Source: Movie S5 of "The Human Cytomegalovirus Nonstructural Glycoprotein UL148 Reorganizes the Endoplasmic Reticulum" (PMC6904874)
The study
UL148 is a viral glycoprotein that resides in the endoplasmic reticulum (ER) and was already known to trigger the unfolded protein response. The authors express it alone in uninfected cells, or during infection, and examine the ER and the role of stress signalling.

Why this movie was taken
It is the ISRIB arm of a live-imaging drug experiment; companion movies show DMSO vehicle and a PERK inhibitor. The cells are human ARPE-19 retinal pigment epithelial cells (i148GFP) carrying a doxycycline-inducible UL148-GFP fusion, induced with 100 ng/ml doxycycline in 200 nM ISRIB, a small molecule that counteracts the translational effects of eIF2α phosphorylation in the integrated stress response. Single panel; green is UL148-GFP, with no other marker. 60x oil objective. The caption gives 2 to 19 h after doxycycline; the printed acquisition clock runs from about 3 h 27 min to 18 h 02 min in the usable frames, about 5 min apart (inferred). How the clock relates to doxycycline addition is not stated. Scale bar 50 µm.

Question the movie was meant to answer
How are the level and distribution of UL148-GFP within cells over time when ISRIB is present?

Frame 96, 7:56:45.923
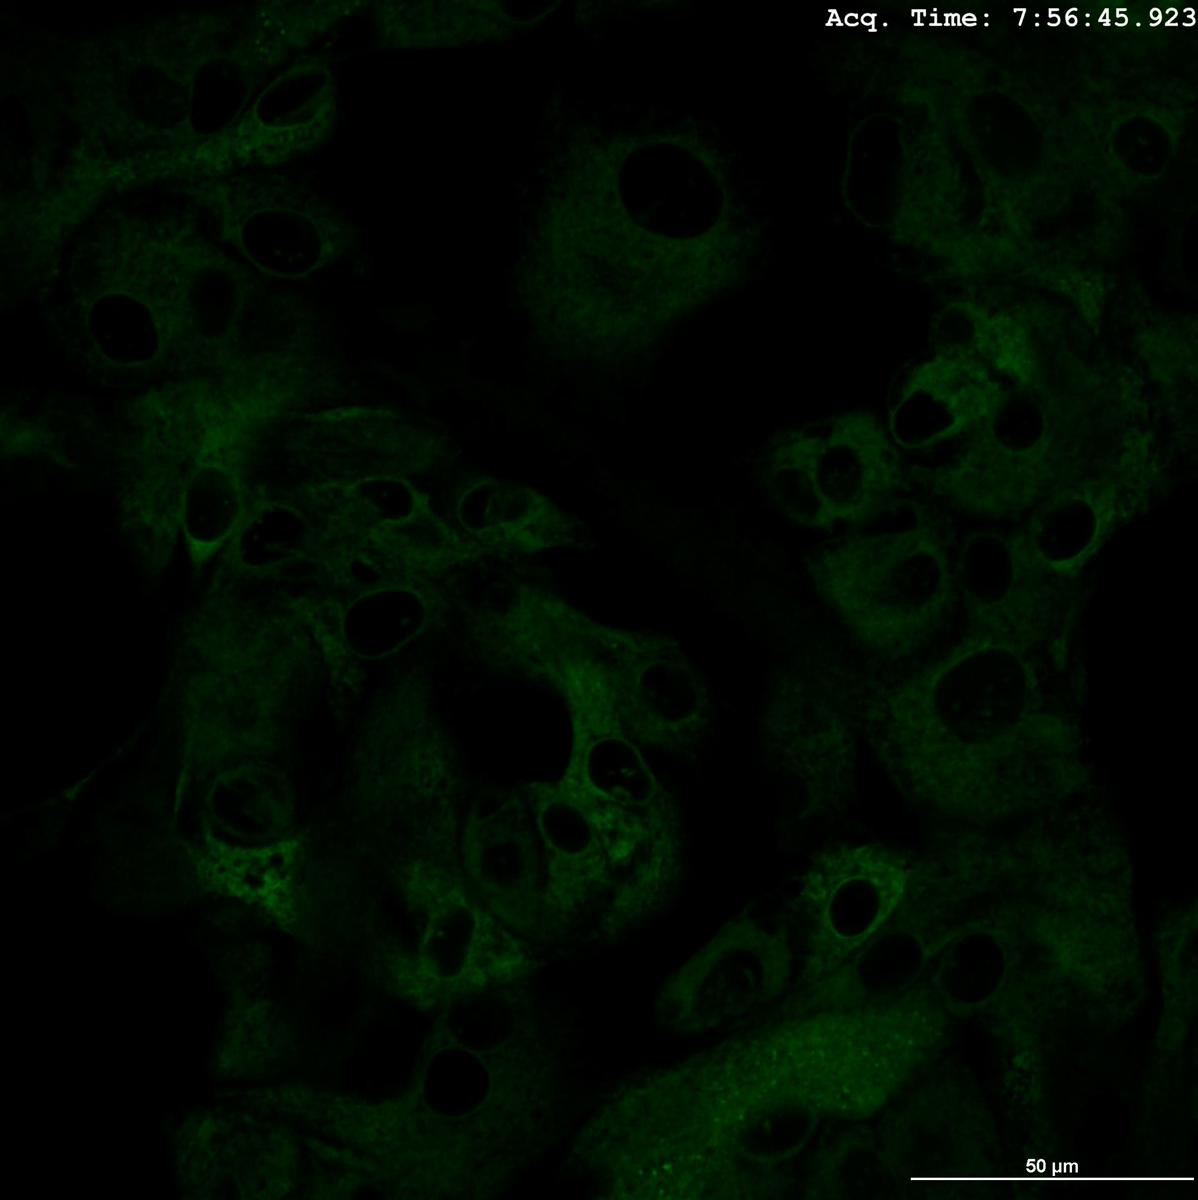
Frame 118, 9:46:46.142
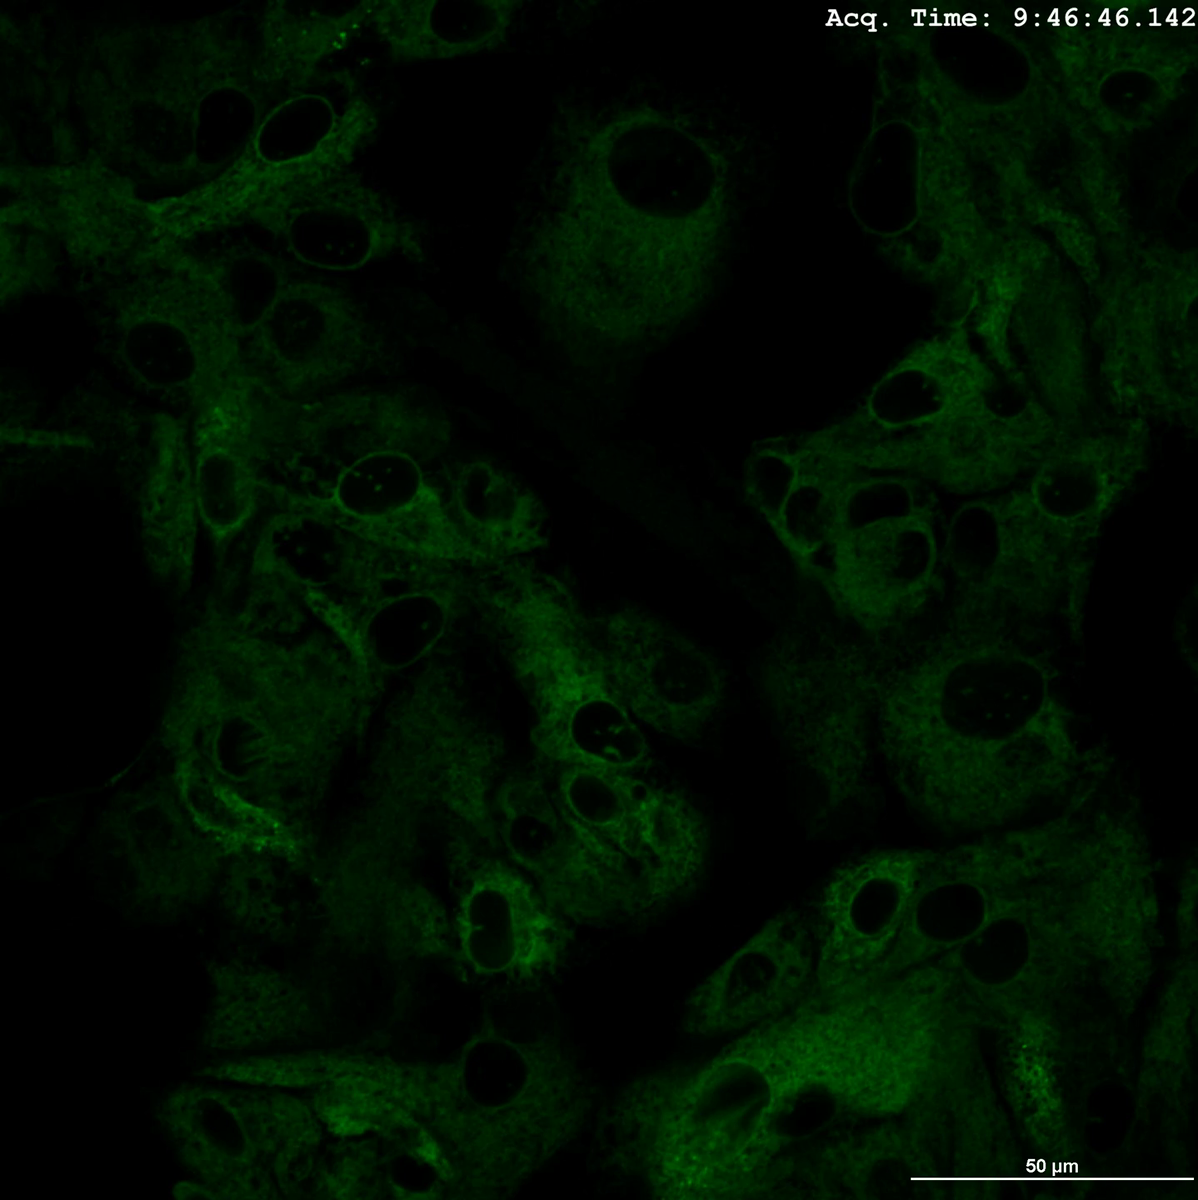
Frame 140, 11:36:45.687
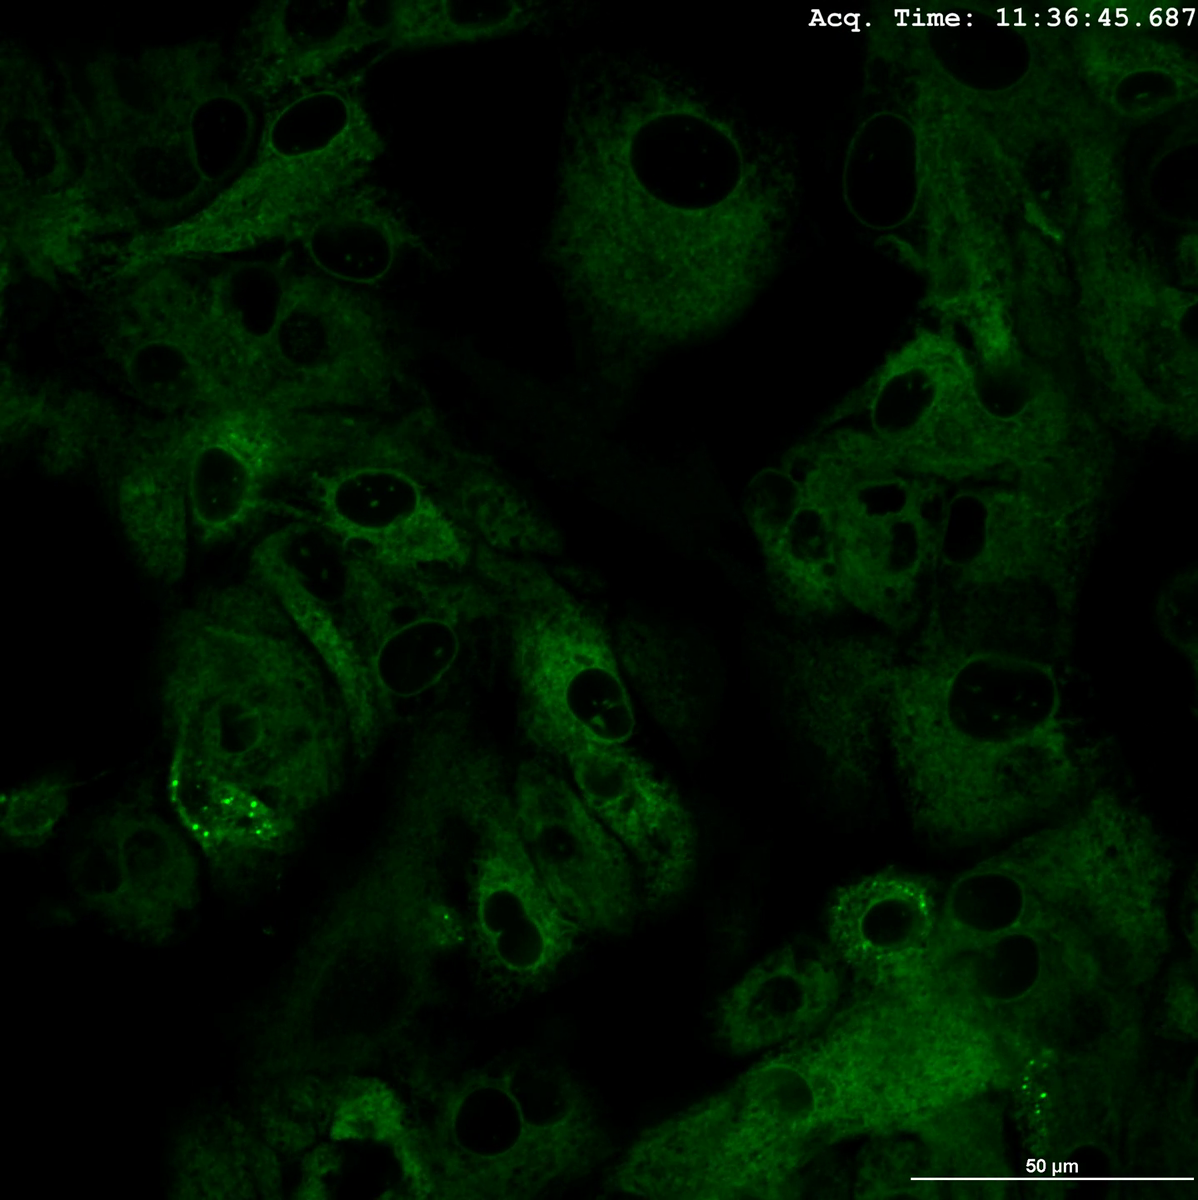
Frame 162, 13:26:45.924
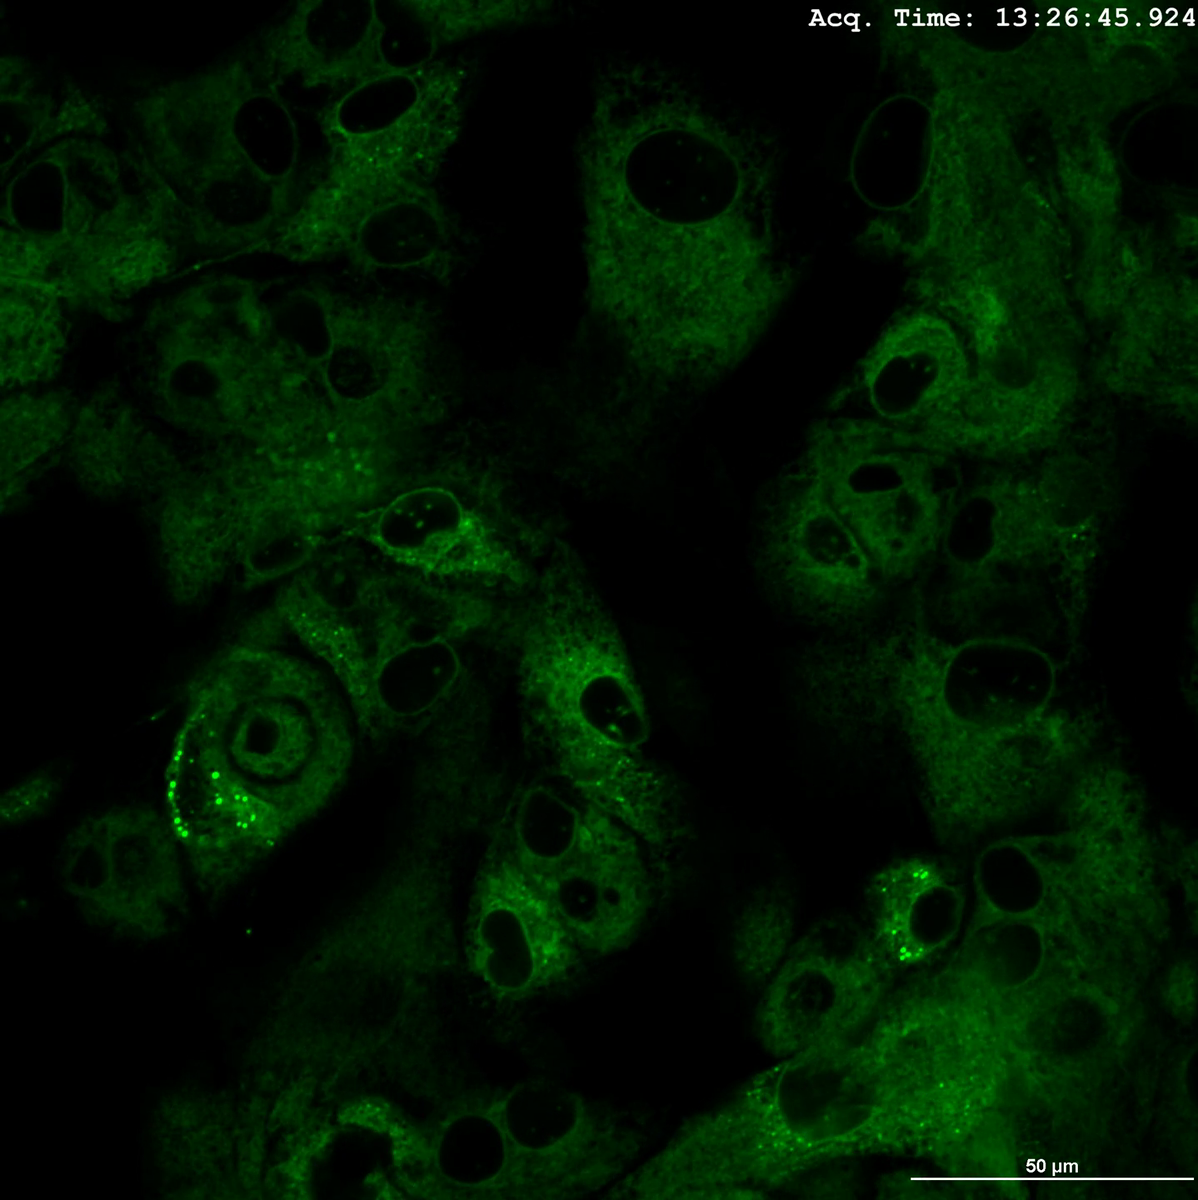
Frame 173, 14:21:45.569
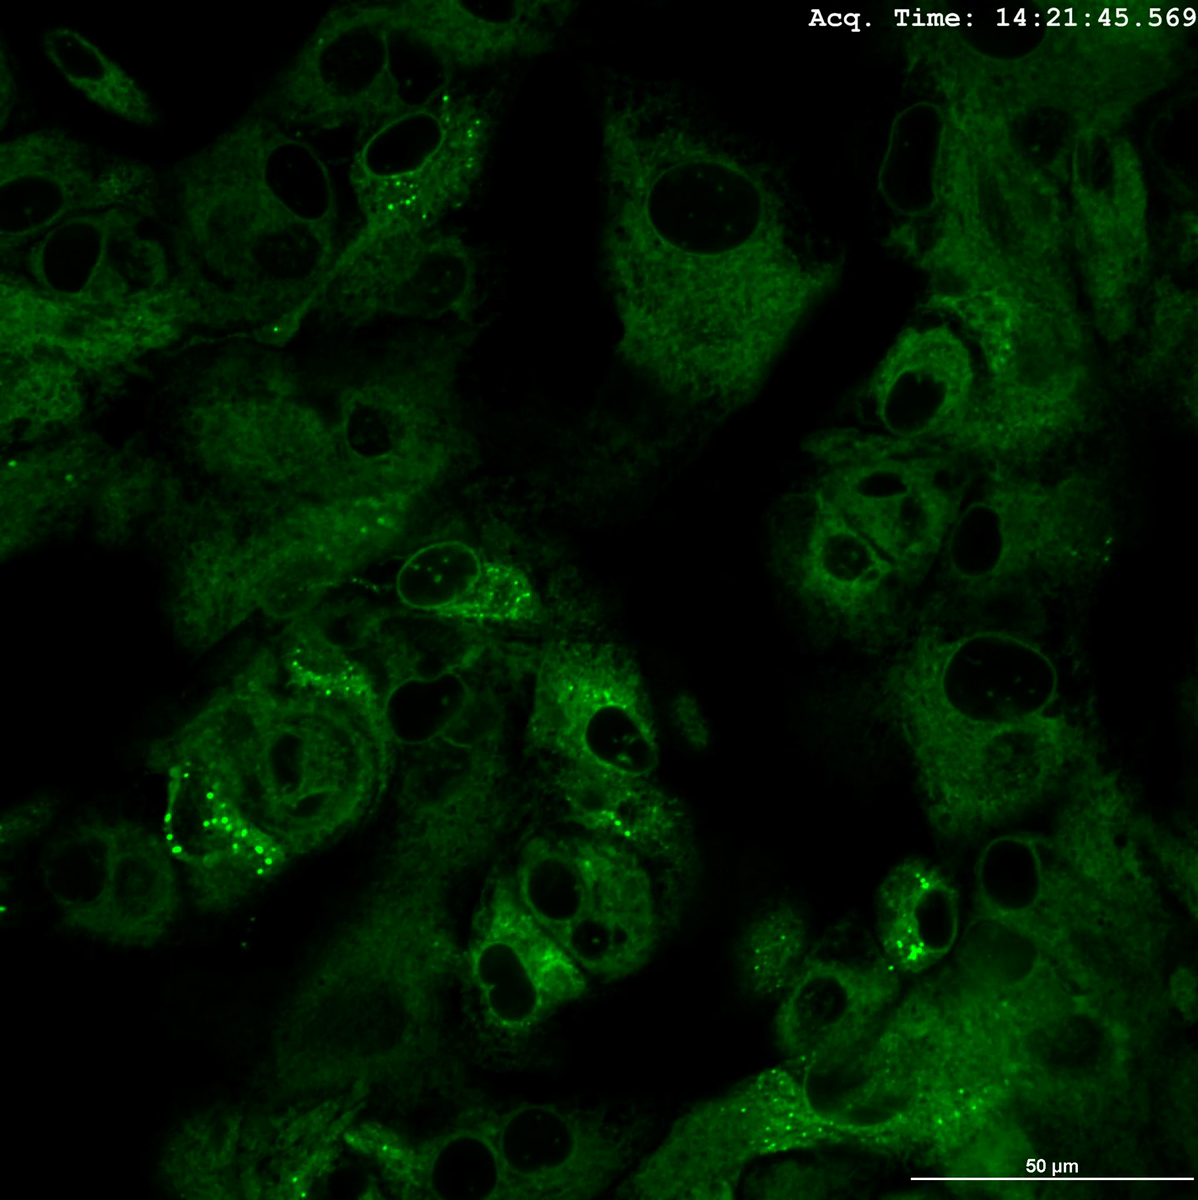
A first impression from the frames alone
Small or squeezed cells cluster UL148-GFP hours before a brighter, broader cell. Seen: beads resolve in the narrow band by about 10 h 10 min and specks ring the compact cell's nucleus from about 10 h 30 min. The brightest diffuse cell stays smooth until about 13 h. The tapered cell and chain cells follow, and the broad isolated cell is among the last. Inference: mean UL148 level does not set onset alone. Small ER volume, ER crowding by compression, lower chaperone capacity or earlier stress could lower the threshold. Thickness also affects apparent brightness and contrast, so the link with cell shape is a hypothesis from few cells.

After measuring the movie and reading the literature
Viral protein clumps start unevenly between cells
With a stress-response blocker present, two small cells clumped a viral membrane protein before one larger, brighter neighbour, but at least one other small cell did not, and nothing here shows that cell size is the cause.

What could not be tested comes first: there is one plane, one colour, no ER-volume, stress or shape control. Any cause is therefore inference.

UL148-GFP first fills the ER evenly and later gathers into puncta. The order reported is real. Of seven tracked cells, six reach onset: narrow band at about frame 120, compact cell 140 (visible specks from about 124-130), broad bright cell 160, then tapered 168, chain 172 and isolated 192. Thus 2 of 2 named small cells precede the one broad bright cell, which is the brightest of seven at frame 124 and has no countable spots then. Its first specks appear beside the nucleus by frames 156-162. Under a stricter fixed spot count its onset is 176 and the later order changes.

Brightness alone gives no common threshold: level at onset runs from 48 to 83. But brightness is not irrelevant. The broad cell clusters before the four dimmer, later cells or non-responders apart from the two early ones. Among six cells, brighter-first and smaller-first each get 10 of 15 pairs right, so these tracks cannot separate them.

Size is not established. The compact neighbour stays almost smooth to about frame 192 by eye. At frame 136, 5 of 11 small and 0 of 11 larger cells have spots (p 0.035), but only 2 of 6 choices of threshold and cut-off fall below 0.05. A strong contrast-footprint correlation (-0.80) is equally strong in unspotted cells (-0.84): larger cells look smoother before any puncta. In S3 (19 cells) and S4 (25 cells), contrast follows GFP level and footprint adds nothing detectable. In S5 contrast does not follow level (rho 0.04), which counts against a simple level account here.

Band and compact cell led in level at frame 62, but by only about an hour, and the broad cell had overtaken both by about frame 104. Cumulative exposure at onset also differs twofold. The broad cell is an odd comparator, starting with specks that fade.

My reading is ordinary variation in induction, concentration, stress state and nucleation, with optical sectioning contributing. 

The paper reports population timing and near-abolition of puncta to 13 h. Fig. 10E insets appear to show the last tracked cell to cluster while the overview shows the bright band: a modest caution, with frame matching inferred. ER geometry affects puncta size for another misfolded ER protein (PMC8486381); what is new is only this uneven order in a few cells.

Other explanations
1. Small or compressed ER lowers the threshold (reader's hypothesis; about 15% as main cause). For: at frame 136, 5 of 11 cells below 450 um2 and 0 of 11 larger cells had spots (p 0.035). Against: 6 of 11 small cells had none; p is 0.026-0.25 over six threshold/cut-off choices, only 2 of 6 below 0.05; a slim chain cell waits to level 83; the broad cell precedes the smaller tapered and chain cells by the contrast rule; no support in S3/S4. Nuclear area, a weak proxy from a low-recall detector, had no consistent relation, though S3 frame 210 was -0.49 (p 0.045). 
2. Texture/thickness artefact (contributor about 50%; sole cause about 10%). For: contrast vs footprint is -0.80 in all 22 cells and -0.84 in the 16 UNSPOTTED ones; the broad cell's baseline contrast at frame 104 was already lowest (0.31; band 0.79, compact 1.01). Against: early specks in the broad cell resolved well; band beads plain by eye; in S2 the hand-disc relation was weak (-0.18, p 0.53, 15 cells), though nuclear-ring values in S2 were -0.71 and -0.48 at frames 80 and 110. 
3. Earlier induction or longer dwell (about 25% as main cause): fits the first two cells; cumulative exposure does not equalise. 
4. The broad cell is a poor comparator: it began with bright specks that faded as diffuse signal rose; their nature is unknown. 
5. Cell-to-cell differences in ISRIB effect: untestable without a reporter.
Probabilities overlap because these can combine.

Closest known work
Nearest opened: PMC6904874 (source; passages read): same cells, puncta and ISRIB delay, population timing only. PMC8486381 (opened, passages): misfolded Akita proinsulin puncta enlarge when ER sheets replace tubules. Same: ER geometry affects puncta of an ER cargo. Different: ER shape changed genetically, and puncta size rather than onset versus cell footprint. Not opened, search abstracts only: PMC8026990 (strong ER stress gives PERK-dependent ER whorls); PMC2950841 (cells very heterogeneous in inclusion formation, partly stochastic in a model). Left as new: only the uneven order of UL148 clustering in a few cells under ISRIB; no established size rule. Searches were limited.

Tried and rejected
A loose spot threshold counted ER texture; replaced by a stricter one. Even then the tapered cell scored up to 9.7 spots per 100 um2 at frame 84, before visible puncta, so thin bright ER still adds false counts. First nucleus script printed nothing; the faster one had limited recall. Discs on the bean-nucleus and upper cells included nuclear rims and nucleoli; dropped from numbers. The -0.80 contrast-footprint link was rejected as evidence for puncta. Onset vs footprint in six cells: rho 0.54 (p 0.27), or 0.83 (p 0.04) with the broad cell's later count onset; onset vs level at frame 124: -0.37 (p 0.47). S2 hand discs gave 26 and 16 spots per 100 um2 in two cells, likely from nuclear rims or coarse ER. Footprints were estimated by eye, unblinded. S1 was not measured by hand.

